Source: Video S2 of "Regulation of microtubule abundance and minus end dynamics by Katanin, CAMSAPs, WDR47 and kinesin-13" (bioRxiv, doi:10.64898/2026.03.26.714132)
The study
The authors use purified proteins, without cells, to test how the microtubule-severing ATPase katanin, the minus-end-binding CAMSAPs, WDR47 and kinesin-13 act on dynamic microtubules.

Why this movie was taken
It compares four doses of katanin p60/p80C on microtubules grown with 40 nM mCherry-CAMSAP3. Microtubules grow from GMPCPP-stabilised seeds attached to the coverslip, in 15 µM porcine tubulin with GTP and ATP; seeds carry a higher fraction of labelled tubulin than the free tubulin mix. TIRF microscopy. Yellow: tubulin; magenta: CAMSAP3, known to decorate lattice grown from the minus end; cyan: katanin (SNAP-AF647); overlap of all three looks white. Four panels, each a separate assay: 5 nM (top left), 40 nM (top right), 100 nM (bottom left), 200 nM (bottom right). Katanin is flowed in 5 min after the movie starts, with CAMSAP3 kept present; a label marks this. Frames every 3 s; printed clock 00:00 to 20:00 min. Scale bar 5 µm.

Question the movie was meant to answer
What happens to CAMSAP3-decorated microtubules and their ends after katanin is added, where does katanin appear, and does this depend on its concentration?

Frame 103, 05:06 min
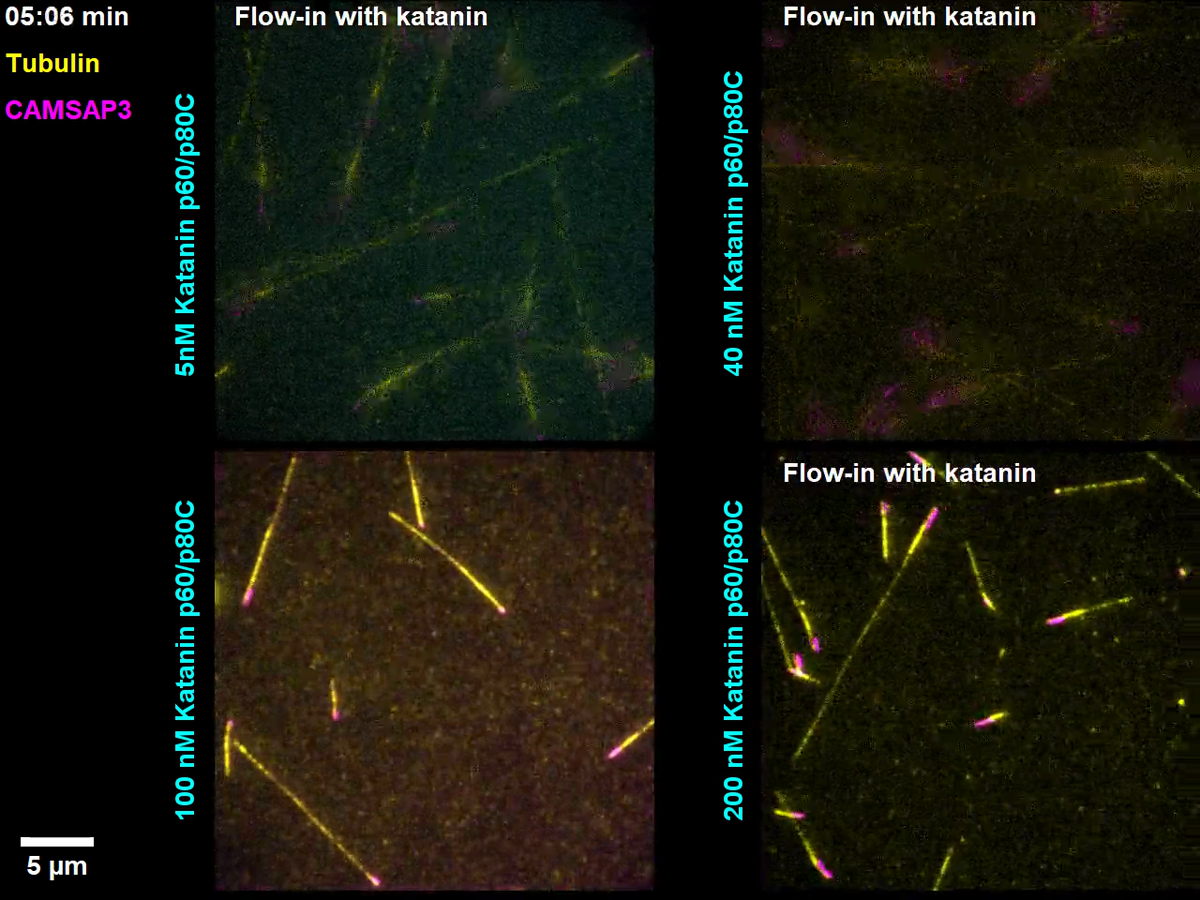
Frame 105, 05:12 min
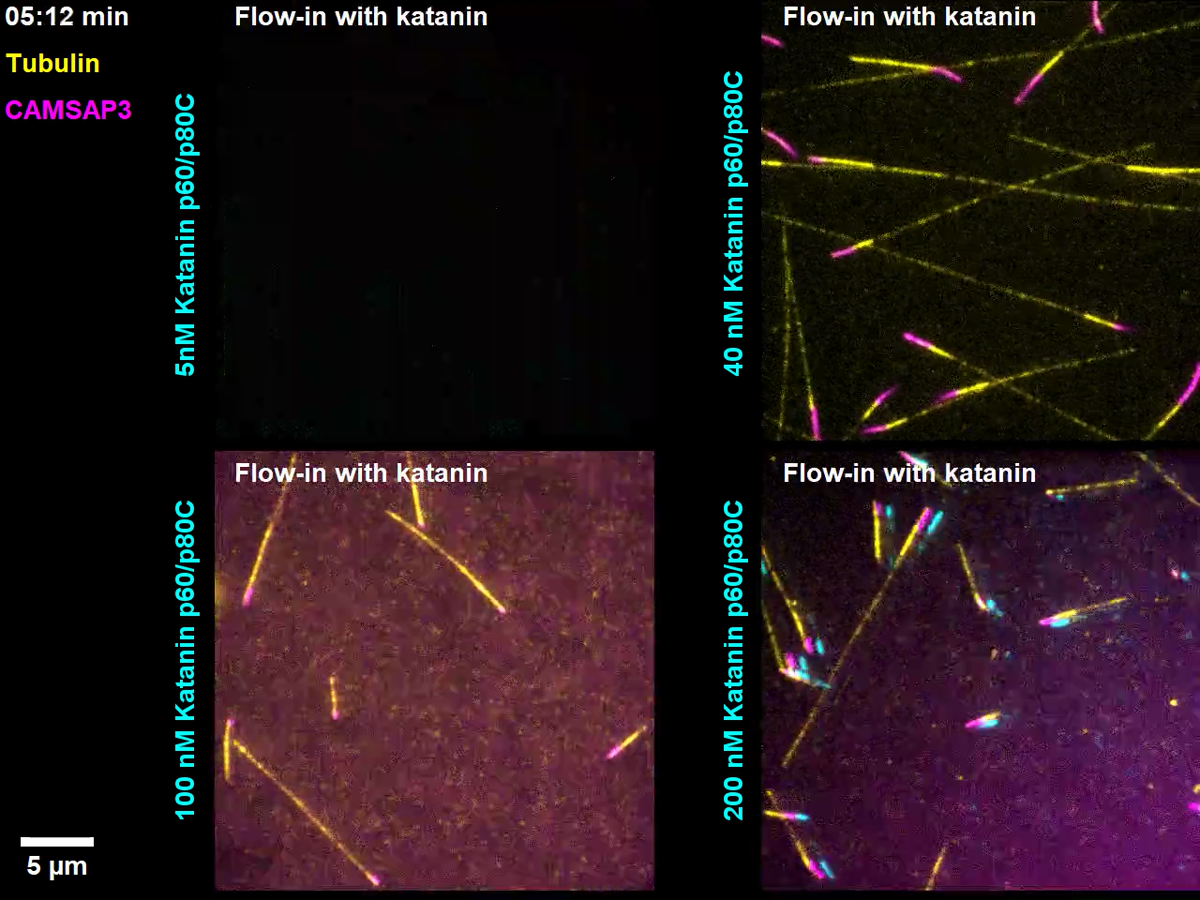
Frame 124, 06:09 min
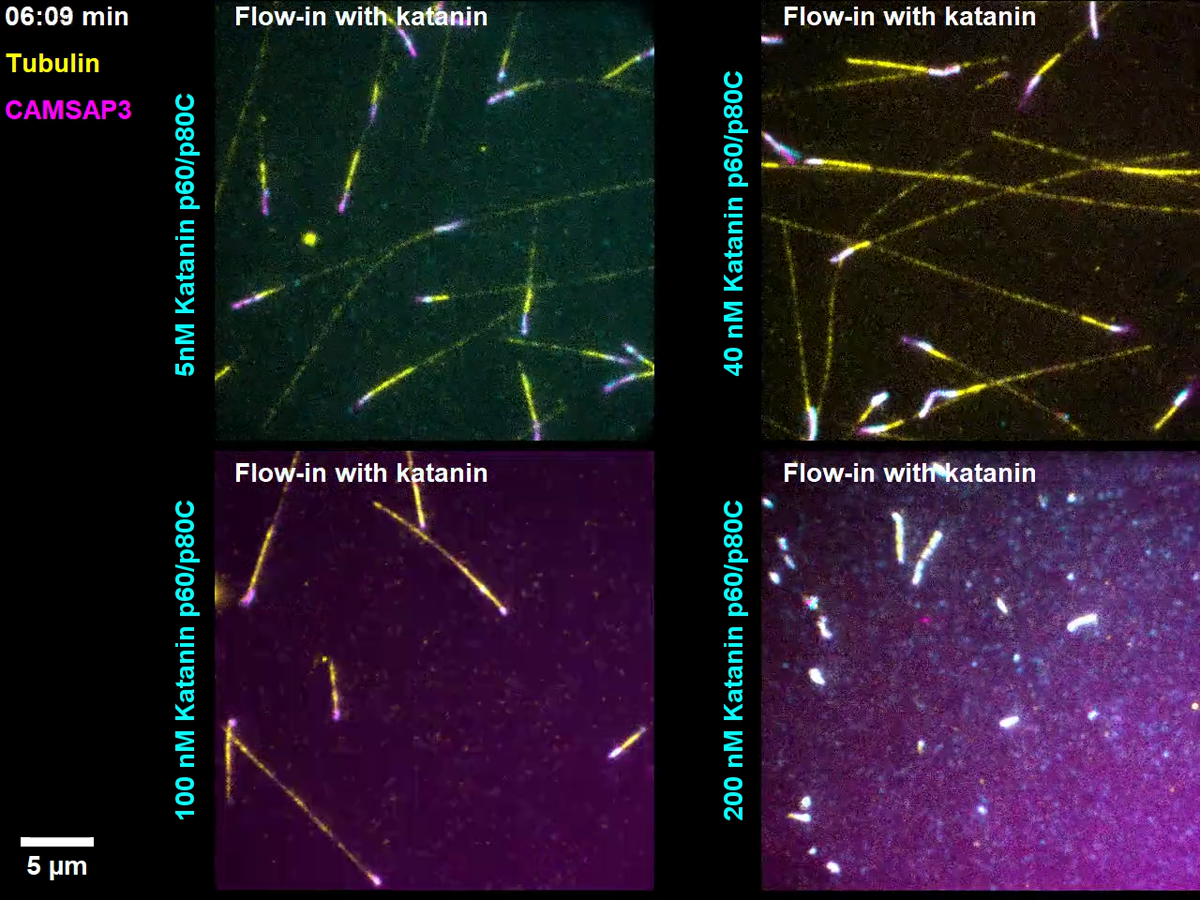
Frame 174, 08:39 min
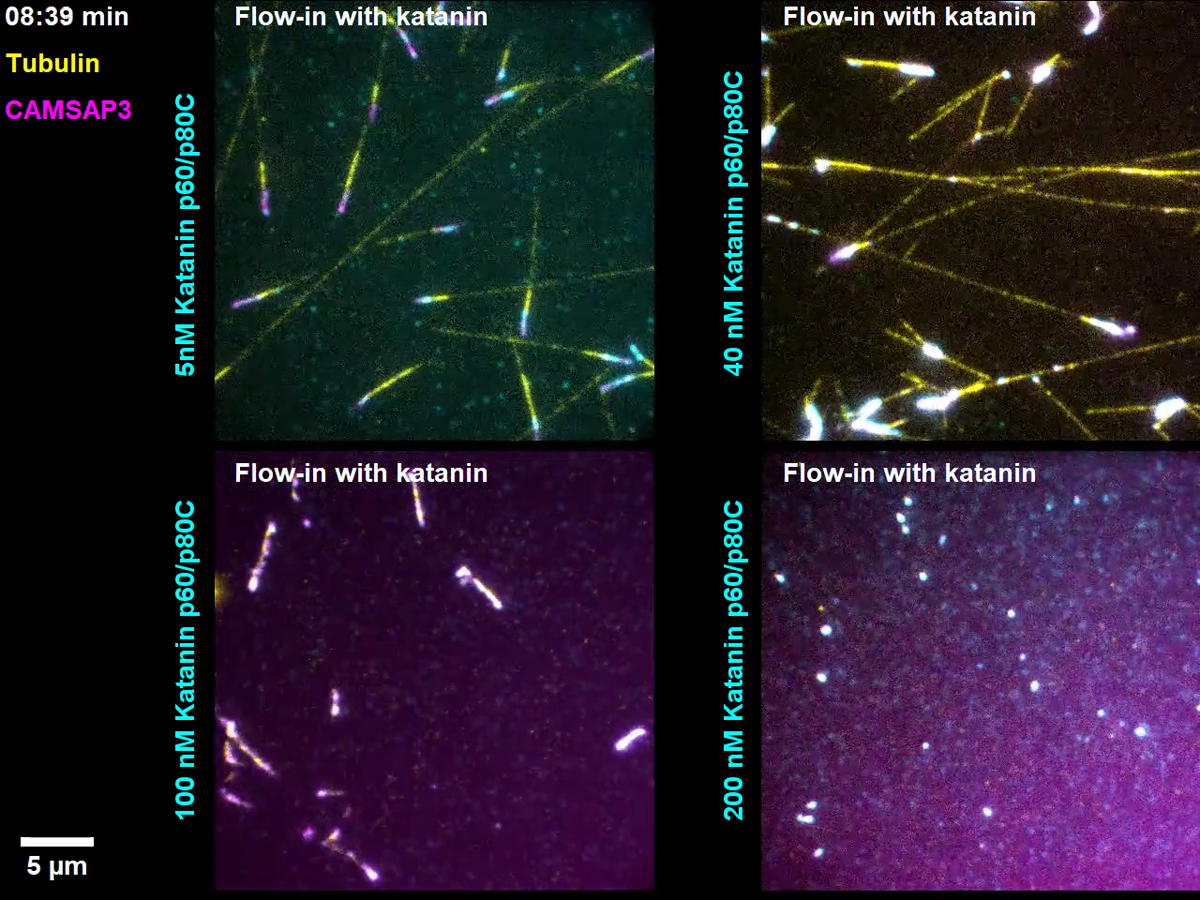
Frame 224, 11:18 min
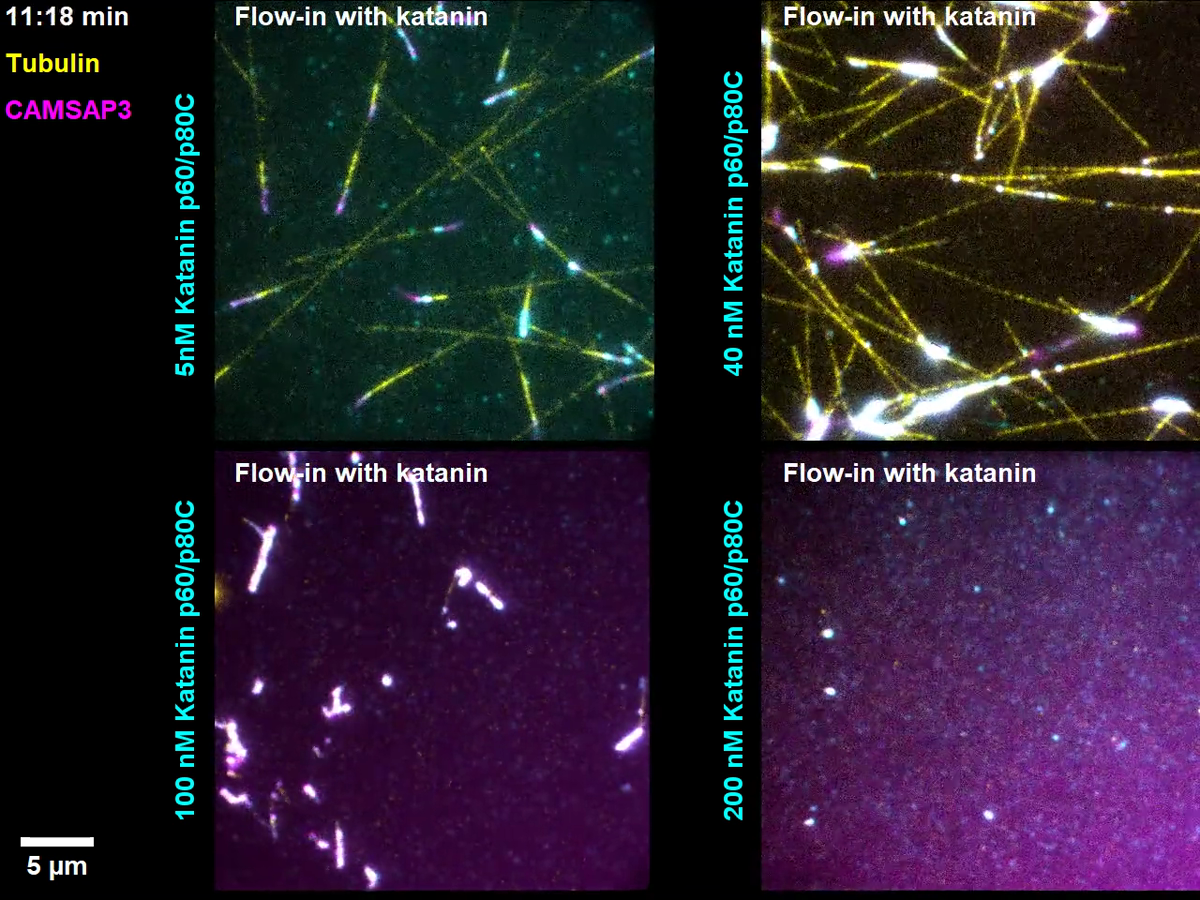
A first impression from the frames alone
Katanin may mark bare lattice before CAMSAP3 joins, reversing the initial recruitment order. Seen: around frames 148-159 a short stretch of otherwise dim lattice carries mainly katanin signal with little CAMSAP3. By frames 171-174 the same lattice carries a row of separate spots, several containing tubulin, katanin and CAMSAP3 together. At flow-in the order was the opposite, with katanin landing on lattice already coated with CAMSAP3. Inference: katanin may open the wall, and CAMSAP3 may then bind the damaged sites or newly exposed minus ends. This would make recruitment mutual and self-reinforcing. Only one clear case is visible, and different display thresholds could hide early CAMSAP3.

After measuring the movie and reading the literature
Katanin-rich streak, but not katanin first
A katanin-rich streak that appears on one plain microtubule already carries some CAMSAP3 within about one 3 s frame, and a second microtubule then grows out from it, so it looks more like a cut, coated fragment settling there than katanin marking the wall first and calling in CAMSAP3.

The tests that would settle the mechanism could not be run: separate raw channels, a colour-bleed control at matched brightness, and inactive katanin. What follows concerns one streak.

In the 40 nM assay an undecorated microtubule crossing the left edge gains a cyan streak. The first reader proposed that katanin marked bare wall and CAMSAP3 followed.

The streak is real. After unmixing the colours, the lattice is bare to frame 142 and carries a streak about 0.8 um long at frame 143, one 3 s step later. It is katanin-rich: the CAMSAP3-to-katanin ratio is 0.31 at frame 144 and about 0.7 from frame 174. It later splits into spots.

The order is not shown to be reversed. CAMSAP3 crosses threshold in the same frame as katanin at 8 of 11 positions along the streak and within one frame at 10 of 11. Over 49 other automated sites in the panel, CAMSAP3 is first at 15, together at 18 and katanin first at 16. The method does find CAMSAP3 first on ends coated before flow-in.

Some measurements lean the other way. Half-maximum lags of ten or more frames are katanin-first at 7 of those 49 sites and CAMSAP3-first at 1, though at 100 nM they are 0 and 15 of 46. One hand-picked spot shows faint katanin 18 frames early. Video S3 leans katanin-first (55 of 90), but glass-bound katanin confounds it.

A second filament seems to be involved. Tubulin rises with the streak by about one lattice's worth, although bleed could explain up to roughly 18 of 25 units. From about frame 157 a tubulin front advances beyond the streak ahead of katanin at about 2.0 um/min, near the 2.3 of two other growing ends. Before that, for 40 s, katanin's edge was level with or just ahead of tubulin's. I favour a cut, coated fragment settling beside the microtubule and seeding a new one (about 0.55); its origin and landing are inferred. Joint loading on the old lattice is the main rival (about 0.27).

Katanin alone at 40 nM gives lattice signal no larger than tubulin tint in Video S1 (10.8 to 16.5 units), whereas 100 nM rises clearly, and the authors state that 40 nM does not bind.

The paper already reports that fragments persist, start new microtubules and form bundled brushes; Fig. 2E shows this field. What remains is a lag in CAMSAP3 amount on one streak, which may be binding from solution, an optical effect or mild feedback.

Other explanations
(1) Katanin and CAMSAP3 load together on the old lattice or a plus end there, perhaps with tubulin repair: about 0.27. For: the streak spreads along the lattice, onsets coincide, tubulin step partly explicable by bleed. Against: 0.8 um in one frame; a tubulin front leaves it.
(2) First reader's model, katanin opens the wall and CAMSAP3 follows: about 0.1. For: C/K rises; C half-maximum lags by 15 frames on the streak; bot70 has faint katanin 18 frames before CAMSAP3 (half-maxima 188 and 189); among 49 sites, half-maximum lags of 10 or more frames are 7 katanin-first against 1 CAMSAP3-first; S3 leans katanin-first. Against: same-frame onset at 8 of 11 streak positions; onsets balanced (16 v 15 of 49); at 100 nM such lags are 0 katanin-first against 15 CAMSAP3-first of 46; katanin alone at 40 nM does not bind lattice. Wall opening itself is untested.
(3) Display or optical effect delaying visible CAMSAP3: about 0.08 alone, likely a contributor. Blue background is near zero (2), so weak CAMSAP3 may be clipped; far-red reaches slightly deeper in TIRF (established knowledge). A fourfold C rise in place is too large for depth alone (inference). Saturation: green up to 14% of ROI pixels by frame 160, 19% at 164 (blue 14%).

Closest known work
Nearest, opened: the source preprint 10.64898/2026.03.26.714132; same field; cut CAMSAP3-katanin fragments persist and seed bundled microtubules. Left over: arrival timing on one streak, not reported there.
PMC9998277 (opened by keyword): CAMSAP3 D2 prefers expanded lattice, a possible reason to bind altered lattice; passages returned had nothing on katanin.
Abstract only, not opened: PMC8490363, katanin cuts to make seeds whose minus ends CAMSAPs stabilise in cilia, so CAMSAP after katanin is already proposed; PMC10756542, SPIRAL2 binds minus ends after cutting in plants; PMC13229199, spastin damage sites take up GTP-tubulin and recruit EB1; PMC3521757, spastin and katanin binding and diffusing on microtubules.

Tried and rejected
Splice or repeated frame at 143: differences steady. Saturation hiding order: small at onset. Stage shift: lattice steady within about 1-3 px. Positive control: pre-coated CAMSAP3 stretches read C 103, K about 6 before flow, then K 62 at frame 114, so CAMSAP3-first is detectable. Failed controls: isolated katanin dots in the 40 nM panel (n=7, all over tubulin); first version crashed. S3 ordering test not used as evidence for either side because of surface dots, although it leans katanin-first. Automated sites include seed-adjacent and brush sites and were not checked by eye one by one. The 7 lagging sites were not followed individually. No further tests were run after the first draft, to keep within the call limit.

